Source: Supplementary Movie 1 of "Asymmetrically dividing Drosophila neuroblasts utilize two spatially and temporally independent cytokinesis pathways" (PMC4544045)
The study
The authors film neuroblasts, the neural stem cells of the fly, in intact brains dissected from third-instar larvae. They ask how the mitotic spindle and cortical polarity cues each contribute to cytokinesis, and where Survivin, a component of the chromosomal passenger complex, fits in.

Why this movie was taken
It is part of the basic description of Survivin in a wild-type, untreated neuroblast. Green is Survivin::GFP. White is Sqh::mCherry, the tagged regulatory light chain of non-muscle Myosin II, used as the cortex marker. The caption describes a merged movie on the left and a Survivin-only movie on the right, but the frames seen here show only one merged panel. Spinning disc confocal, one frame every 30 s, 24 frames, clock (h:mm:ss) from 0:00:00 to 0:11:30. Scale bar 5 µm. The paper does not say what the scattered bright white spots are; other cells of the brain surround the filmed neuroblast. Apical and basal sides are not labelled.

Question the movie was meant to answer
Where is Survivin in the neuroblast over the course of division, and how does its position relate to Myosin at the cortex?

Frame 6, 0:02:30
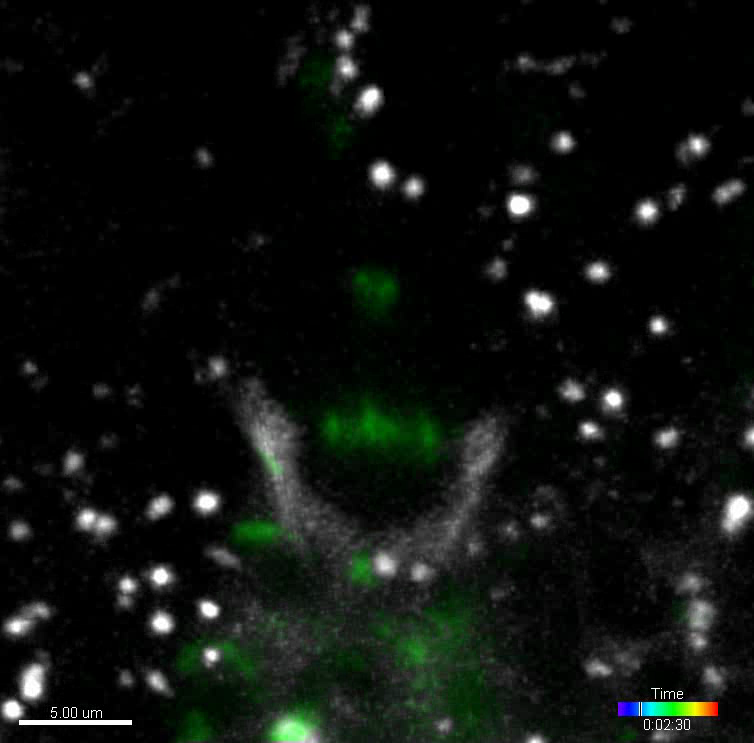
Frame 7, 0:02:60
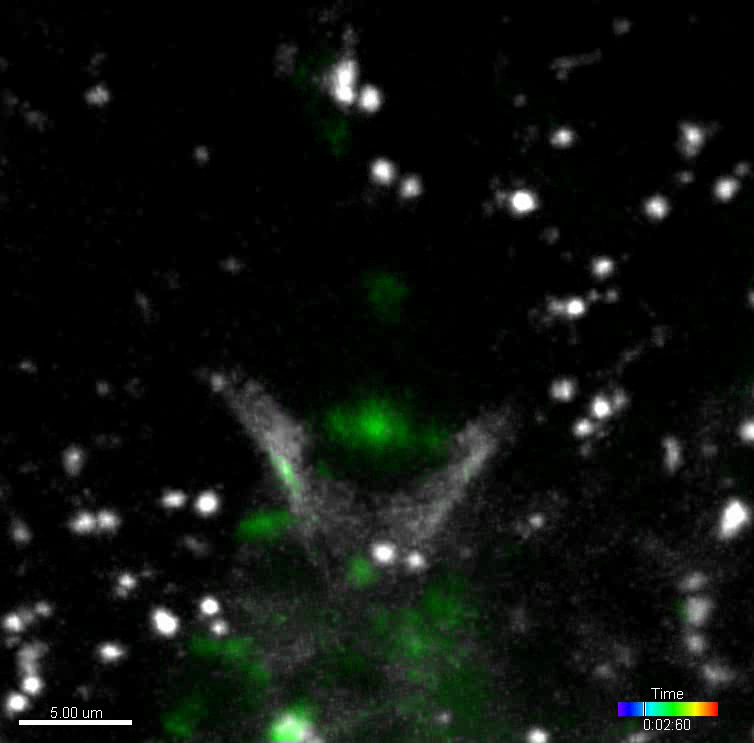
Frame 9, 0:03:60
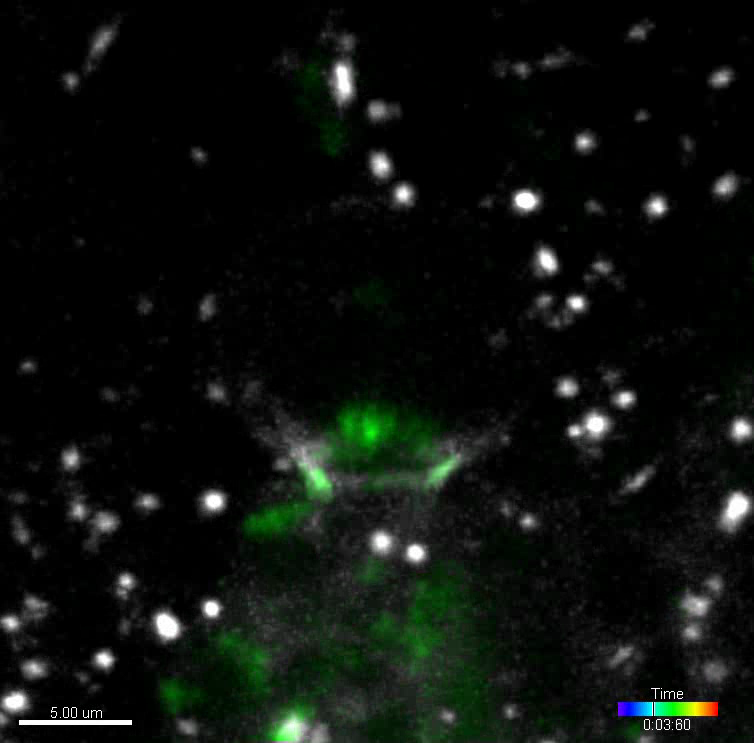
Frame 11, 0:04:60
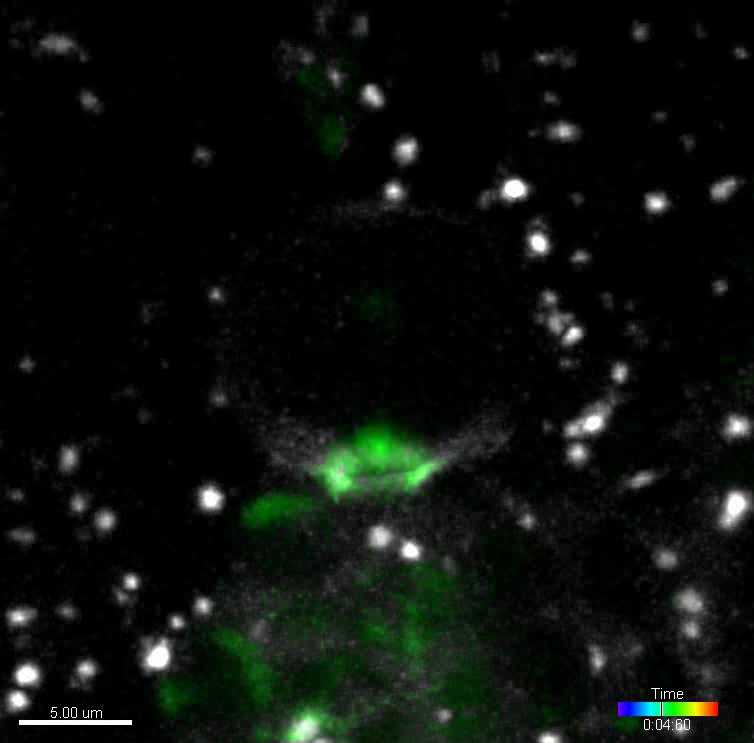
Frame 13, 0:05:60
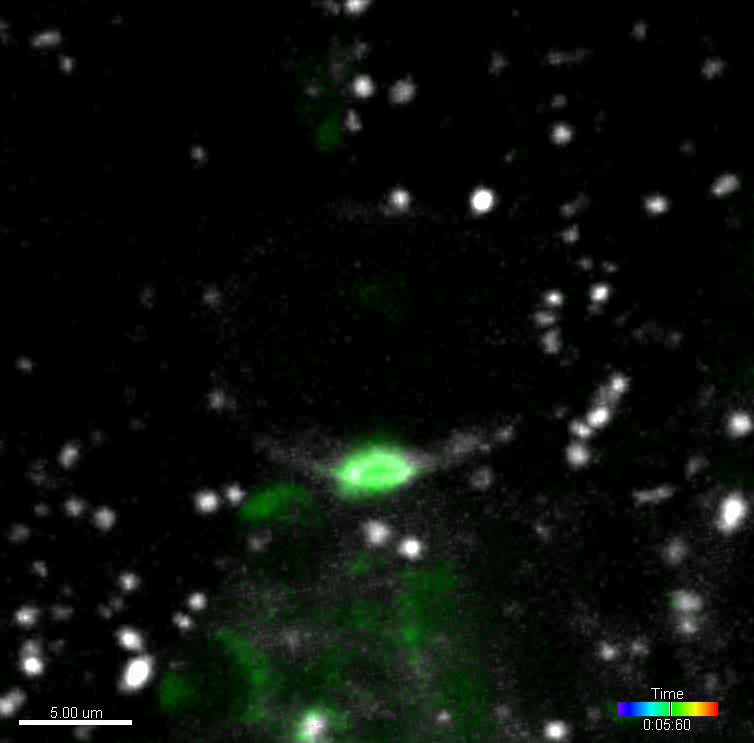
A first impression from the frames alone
The contractile ring forms basal to the Survivin midzone, and the midzone is then drawn down into it. Seen: midzone Survivin forms a band about 2 µm apical to the paired cortical streaks at 0:03:60. It bends into a dome whose sides curve down to the ring, then sinks into the ring by 0:05:60, while the ring keeps nearly the same axial position. Known: in a simple spindle-cue model the furrow forms at the midzone plane, and fly neuroblasts also have polarity cues that bias myosin basally. Inference: the cortex chooses the furrow site and the midzone is then pulled or re-registered to it, perhaps through peripheral microtubules attached to the ring. A tilted ring could exaggerate the offset.

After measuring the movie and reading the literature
Spindle centre sinks into an already-off-centre division ring
In the one dividing fly neural stem cell measured, Survivin on the middle of the spindle starts about 2 µm above the closing ring and moves down into it within about two and a half minutes while the ring moves much less, a shift the source paper already describes and plots.

What cannot be tested comes first: no movie here cuts microtubules, stops the ring or gives a 3D volume, so the cause of the movement is open.

A fly neuroblast divides into a large and a small cell, so its furrow must form off-centre. In this movie the Survivin band on the central spindle and the Survivin-positive cortical ring begin at different heights and later merge.

In 1 of 1 cell with both signals measurable, the midzone stays at 421-429 px from 0:01:60 to 0:03:60, then moves steadily to 470 px by 0:05:60, while the ring stays at 470-478 px in frames 7-13. At 22.6 px/µm the offset is 2.0-2.2 µm in frames 7-9 and near zero at frame 13. Locating the ring by Myosin alone gives 1.6-1.9 µm, falling to 0.1 µm. The upper edge of the central signal moves 1.9 µm, so this is more than a fading band beside a growing ring. Neighbouring tissue is still or moves the other way.

Some measurements limit the claim. The Myosin peak itself moves about 0.6 µm basally, so the ring is not fixed. Early Myosin is a broad cup that also covers the midzone level. The dome is visible, but its flanks overlap the ring pool, and late values suffer from saturation.

Elsewhere, 1 of 4 opened movies clearly repeats it, by eye: in Movie 4 the microtubule bundle drops into the ring. Movie 2 is partial: the midzone moves about 1 µm, but only one side of the furrow is more basal. Movie 8 was not measured and Movie 3 is not testable.

The paper reports the observation. Its Results describe the apical offset and the later basal shift; Fig. 1b marks the two levels in what appears to be this cell; Fig. 1f gives a kymograph, n=9; Fig. 3f shows that the pools align in dlg;;pins and mud cells with symmetric spindles; Fig. 8a draws the alignment.

The interpretation is partly supported. Basal furrow placement before midzone alignment fits polarity-biased Myosin and apical expansion. The cortex is not the sole authority: without Survivin function or the spindle the furrow slips further basally, and a later paper describes two centralspindlin pools competing over furrow position. Pulling by the ring is inference; spindle-intrinsic asymmetry explains the same pictures and agrees with the mutants.

The finding is real, already published in its source, and of low remaining interest.

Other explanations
1. Spindle-intrinsic asymmetry: half-spindles become unequal and the midzone shifts without being pulled. For: mud and dlg;;pins cells with symmetric spindles show no offset. Against: none decisive. About 40%; not separable here from pulling.
2. Exchange between pools (midzone fades, ring pool grows) instead of movement. For: both pools end in one spot, and G-R saturates late. Against: continuous peak 421 -> 450 px before heavy saturation, upper edge 405 -> 448 px, microtubule bundle moves in Movie 4 by eye. About 10% as the main cause.
3. Tilted ring or changing section. For: left and right streaks differ by up to 9 px in frames 7-13, and Movie 2 has unequal sides. Against: the far-wall line runs nearly level between the streaks; averaging the sides removes in-plane tilt. No z-stack, so not excluded: about 5%.
4. Drift. Against; tissue is still or moves the other way. About 2%.
5. Ring moves up to the midzone. Against: the ring moves 0.35 µm or, by Myosin, 0.6 µm basally, the wrong direction. About 2%.

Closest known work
Nearest, opened: PMC4544045, the source. It states, plots and compares in symmetric-spindle mutants the same offset and shift. Left as new: nothing in the observation; only frame-by-frame numbers for one cell and an untested pulling idea.
PMC5680339, opened in passages: Myosin flows and spindle geometry set the basal furrow in the same cells; the passages read do not follow the midzone descent.
PMC10238489, opened in passages: RhoGEF isoforms and furrow correction. It cites Thomas et al. 2021 (Cell Rep.; not found in the search, not opened) for two centralspindlin pools, on central spindle and peripheral astral microtubules, competing over furrow position. That concerns where the furrow goes, not what moves the midzone.

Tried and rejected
Raw maximum of Myosin per side failed in several frames (bright granules, search edge), so the Survivin x Myosin product was used for the ring, then checked with row-wise Myosin peaks, which agree on the offset but show 0.6 µm of ring movement. G-R saturation late: raw green edge used as a cross-check. Drift rejected. Fading/growth as sole cause disfavoured. Movie 3 unusable for the midzone. Movie 2 two-sided offset not found.

